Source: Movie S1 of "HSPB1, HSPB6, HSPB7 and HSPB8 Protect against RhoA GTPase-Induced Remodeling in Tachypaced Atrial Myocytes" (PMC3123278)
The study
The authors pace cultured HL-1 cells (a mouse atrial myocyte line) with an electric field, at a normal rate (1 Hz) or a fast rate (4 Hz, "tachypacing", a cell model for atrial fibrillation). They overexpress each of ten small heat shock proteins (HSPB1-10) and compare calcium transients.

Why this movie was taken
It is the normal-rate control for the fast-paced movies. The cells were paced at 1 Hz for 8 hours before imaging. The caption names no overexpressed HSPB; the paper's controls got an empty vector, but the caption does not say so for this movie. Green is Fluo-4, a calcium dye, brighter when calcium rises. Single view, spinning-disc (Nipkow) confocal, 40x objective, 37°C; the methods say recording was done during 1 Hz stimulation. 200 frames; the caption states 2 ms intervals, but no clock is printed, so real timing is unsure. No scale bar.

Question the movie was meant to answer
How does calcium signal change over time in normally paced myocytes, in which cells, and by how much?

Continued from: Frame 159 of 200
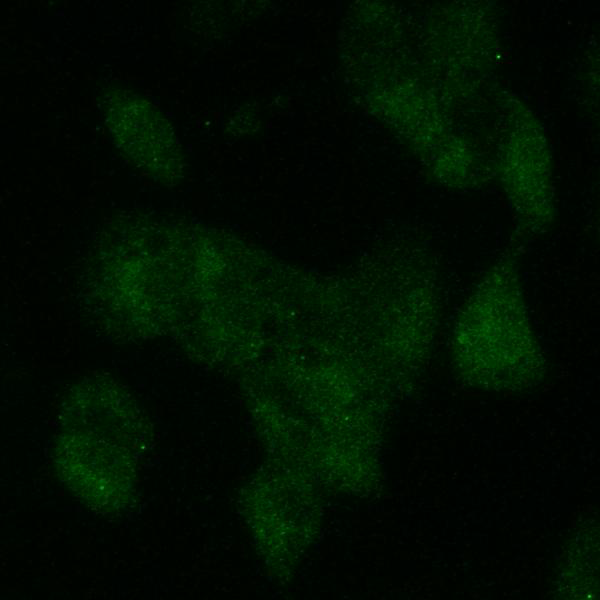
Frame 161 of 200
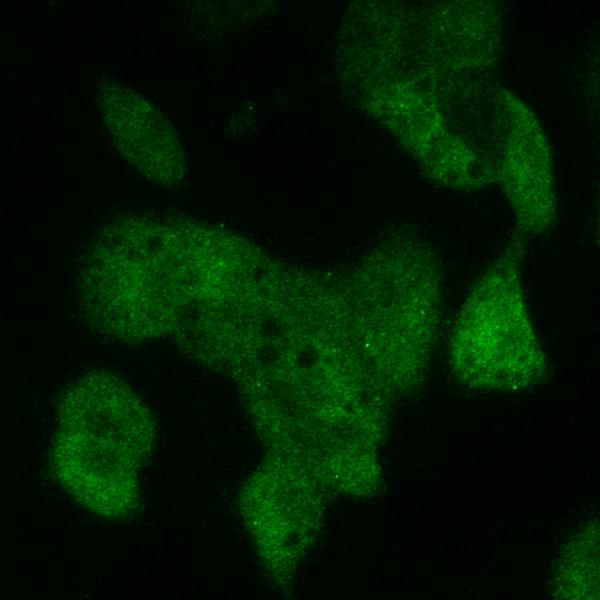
The myocytes' sixth calcium release is now in its upstroke, confirming the onset suspected at frame 159. Fluo-4 rises steeply by frame 160 across the confluent cluster, its lower tapering cell and the cell at the lower-right edge, then gains less by frame 161, as expected if ryanodine receptor flux falls while the store empties. The lower-left pair starts later and still gains strongly at 161. The faint fragment near the spindle cell does not brighten, again arguing against a lamp change.

The upper group's lower cells make nearly all their gain by frame 160, whereas the tapered cell beside the cluster joins only then and still climbs at frame 161. Such consistent ranking over six beats points to stable differences in release between cells, though their molecular cause is not visible. The spindle cell rises steadily, to more than half above rest by frame 161, so it answers this pulse with a slower, smaller release.

Both cells of the lower-left pair now show dim ovals inside brighter cytoplasm, so the nuclear lag unclear at frame 159 has reappeared, probably because their cytosolic rise began only at frame 160.

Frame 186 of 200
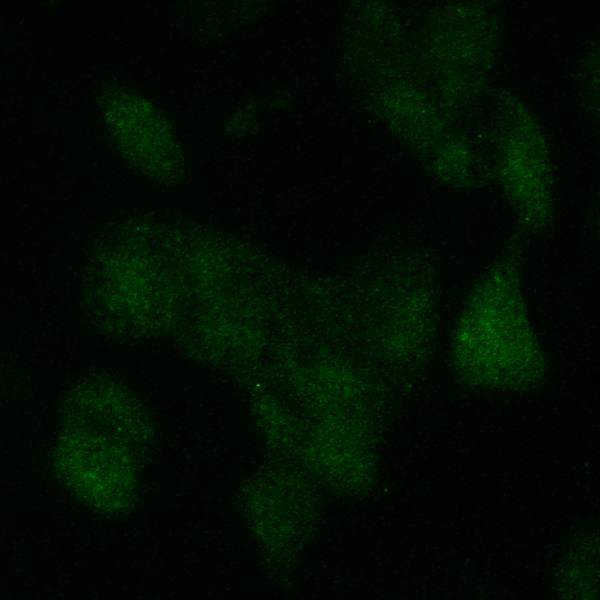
The myocytes are clearing their sixth calcium release, and no seventh starts by frame 186, consistent with the next pulse being due near frame 189. Fluo-4 in the confluent cluster falls most by about frame 173, then only creeps down, so removal by SERCA and the sodium-calcium exchanger probably still brings calcium near its diastolic level before each pulse.

Touching cells recover at different speeds. In the lower-left pair, the upper cell has about three quarters of its neighbour's cytoplasmic signal near the peak, just over half by frame 173, and about two thirds again by frame 186. Its transient is about 7 frames wide at half height, against 9 in the neighbour. Fixed differences in dye loading do not easily explain this changing ratio; faster reuptake or shorter release could. Contact therefore does not equalise their calcium, although gap junctions could still pass current.

The pair's dim ovals have nearly filled by frame 165, and a rounded patch in the cluster's lower lobe outlasts nearby cytoplasm at frame 173, again fitting nuclear lag. The tapered cell stays high to about frame 169, its sixth slow recovery, and the spindle cell is slower still.

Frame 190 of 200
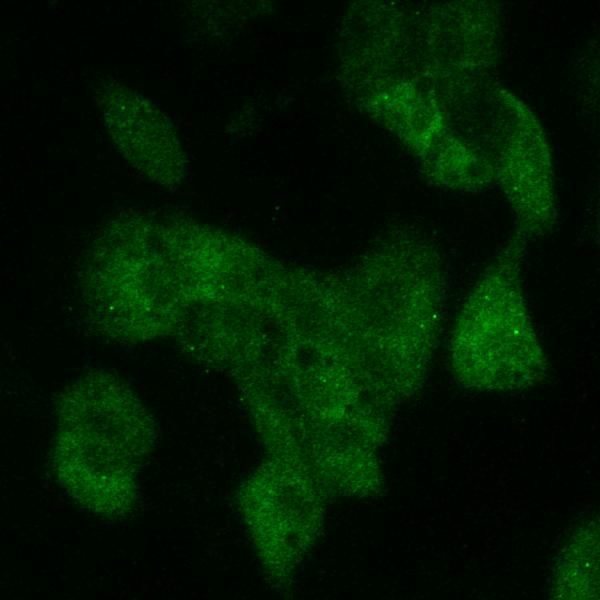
The myocytes rest near diastolic calcium through frame 188, then begin a seventh release with a faint step at frame 189 and a steep one at frame 190. Fluo-4 brightens together across the confluent cluster, its lower tapering cell, the lower-left pair, the upper group's lower cells and the cell at the lower-right edge, while the faint fragment near the spindle cell does not. Every pulse is probably still being captured, with SERCA having refilled the store in time.

The seven half-rises fall 30.0 frames apart, as regular as an external clock. The tapered cell beside the cluster is flat at 189 and rises in the same steep step at 190, just as on every earlier beat, so its lag is a stable fraction of a frame. The spindle cell also rises by about a third in this step.

In the lower-left pair, the upper and lower cells brighten in proportion, at about two thirds of one another's cytoplasmic signal, the same ratio as at rest. The mismatch of the last recovery has therefore reset, which supports differing calcium removal over fixed dye loading. Dim ovals there and in the lower tapering cell again fit nuclei lagging cytosolic release.

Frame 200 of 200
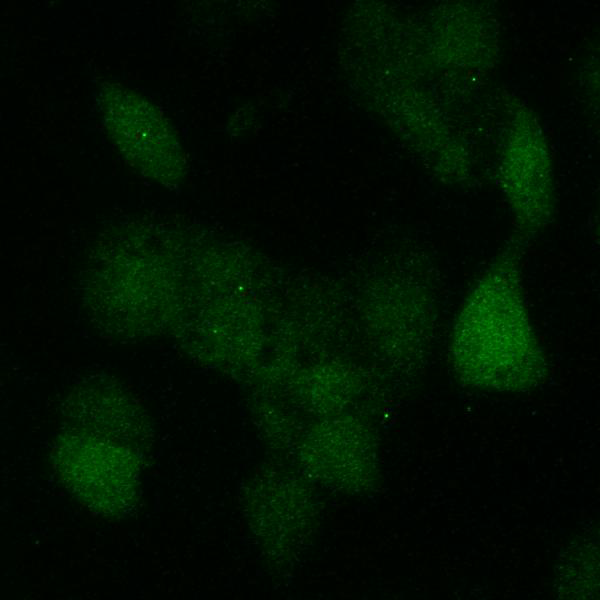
The myocytes are clearing their seventh calcium release when the recording ends, so full recovery of this beat is not seen. Fluo-4 in the confluent cluster is still high at frame 192, then falls through frame 200, while the upper group's lower cells have lost about half their gain by frame 193. The tapered cell brightens after frame 190 and stays high to about frame 198. The spindle cell climbs well above rest and has barely begun to recover at frame 200, in keeping with its slow transients on earlier beats.

Within the cluster, a rounded area darker than its surroundings at frame 190 becomes brighter than them by frame 197. The lower-left pair's lower cell fills its dark oval between frames 192 and 195. Both changes again fit nuclei gaining and losing calcium after the cytosol.

Overall, all clearly loaded cells answer seven regular pulses, but with different sizes and speeds: peaks of roughly 2 to 3.5 times rest in the cluster and about 1.5 to 1.7 in the spindle cell. Each cell's peak varies by only about 1 to 3 percent from beat to beat, with no alternation of strong and weak releases. Fluo-4 remains uncalibrated, so these are relative changes, not calcium concentrations.

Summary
These HL-1 atrial myocytes run a repeating calcium cycle. In atrial myocytes generally, each pulse opens L-type channels, calcium entry triggers ryanodine receptors to empty the sarcoplasmic reticulum, and SERCA and the sodium-calcium exchanger then clear the cytosol. The movie shows only the resulting Fluo-4 signal, not these proteins.

All clearly loaded cells release calcium seven times, with faint onsets at frames 9, 39, 69, 99, 129, 159 and 189 and a steep step one frame later: exactly 30 frames per beat. The cluster peaks within two to three frames of onset and spends 5 to 10 frames above half height, then creeps to a low level before the next release (compare frames 41 and 155). The seventh decay is unfinished at frame 200.

If each release answers one 1 Hz pulse, a frame lasts about 33 ms and the movie about 6.7 s, not the 0.4 s implied by 2 ms. The study's fast-paced movie also beats about every 30 frames, which suggests a common test rate during imaging. Confluent HL-1 cells can beat spontaneously (PMC9849166), but such regular timing in cells that do not touch favours field pacing. Conduction faster than a frame could not be seen, so gap-junction spread is untested.

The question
The movie largely answers this. Calcium rises quickly and falls more slowly on every beat, with no skipped or extra release (upstrokes at 39-41, 69-70, 99-101, 129-130, 159-161 and 189-190; decays at 41-59, 70-95 and 161-186).

Peak signal over rest is about 2 to 3.5 in the cluster, 3.3 in its lower tapering cell, 2.7 in the lower-left pair's cytoplasm, 2.4 in the upper group's lower cells, 2.2 in the tapered cell beside the cluster and 1.5 to 1.7 in the isolated spindle cell. Each cell's peak varies by only 1 to 3 percent between beats, without alternation. A faint fragment near the spindle cell does not respond and serves as a control for lamp changes.

These are relative changes: Fluo-4 is uncalibrated, and an illumination ripple of about 8 percent every four frames had to be removed. In the single fast-paced movie the signal typically rises only about 1.2-fold from a much brighter baseline. That direction fits a weakened transient after tachypacing, but two fields with different brightness cannot prove it.

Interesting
1. Rounded areas, probably nuclei, are darker than the cytoplasm during upstrokes (frames 41, 101, 161), draw level about five frames later, then outlast it. In the lower-left pair's lower cell, the ratio to cytoplasm swings from about 0.7 to 1.4. In ventricular myocytes nuclear calcium likewise rises late through nuclear pores and decays slowly (PMC6373492), which could affect calcium-dependent transcription. The lag is quite certain; the nuclear identity is probable. A nuclear stain with a nucleus-targeted calcium sensor would test both.

2. Recovery speed belongs to the cell. The tapered cell stays above half height for about 12 frames on each beat seen in full, and the upper cell of the lower-left pair recovers faster than the neighbour it touches. Reuptake, release or buffering may differ. The pattern is quite certain, its cause unknown. Ratiometric dye, caffeine-evoked release and later SERCA staining of the same cells could separate these.

3. The isolated spindle cell is captured on every beat, but with the smallest and slowest transient: it peaks about five frames after the cluster begins to rise and needs nearly the whole interval to recover. It may hold little stored calcium, pump weakly, buffer strongly or be less differentiated. The slow response is quite certain, the reason a guess. Its recovery barely fits 1 Hz, so faster pacing might leave its calcium raised. Caffeine and a pacing-rate series on such cells would test this.

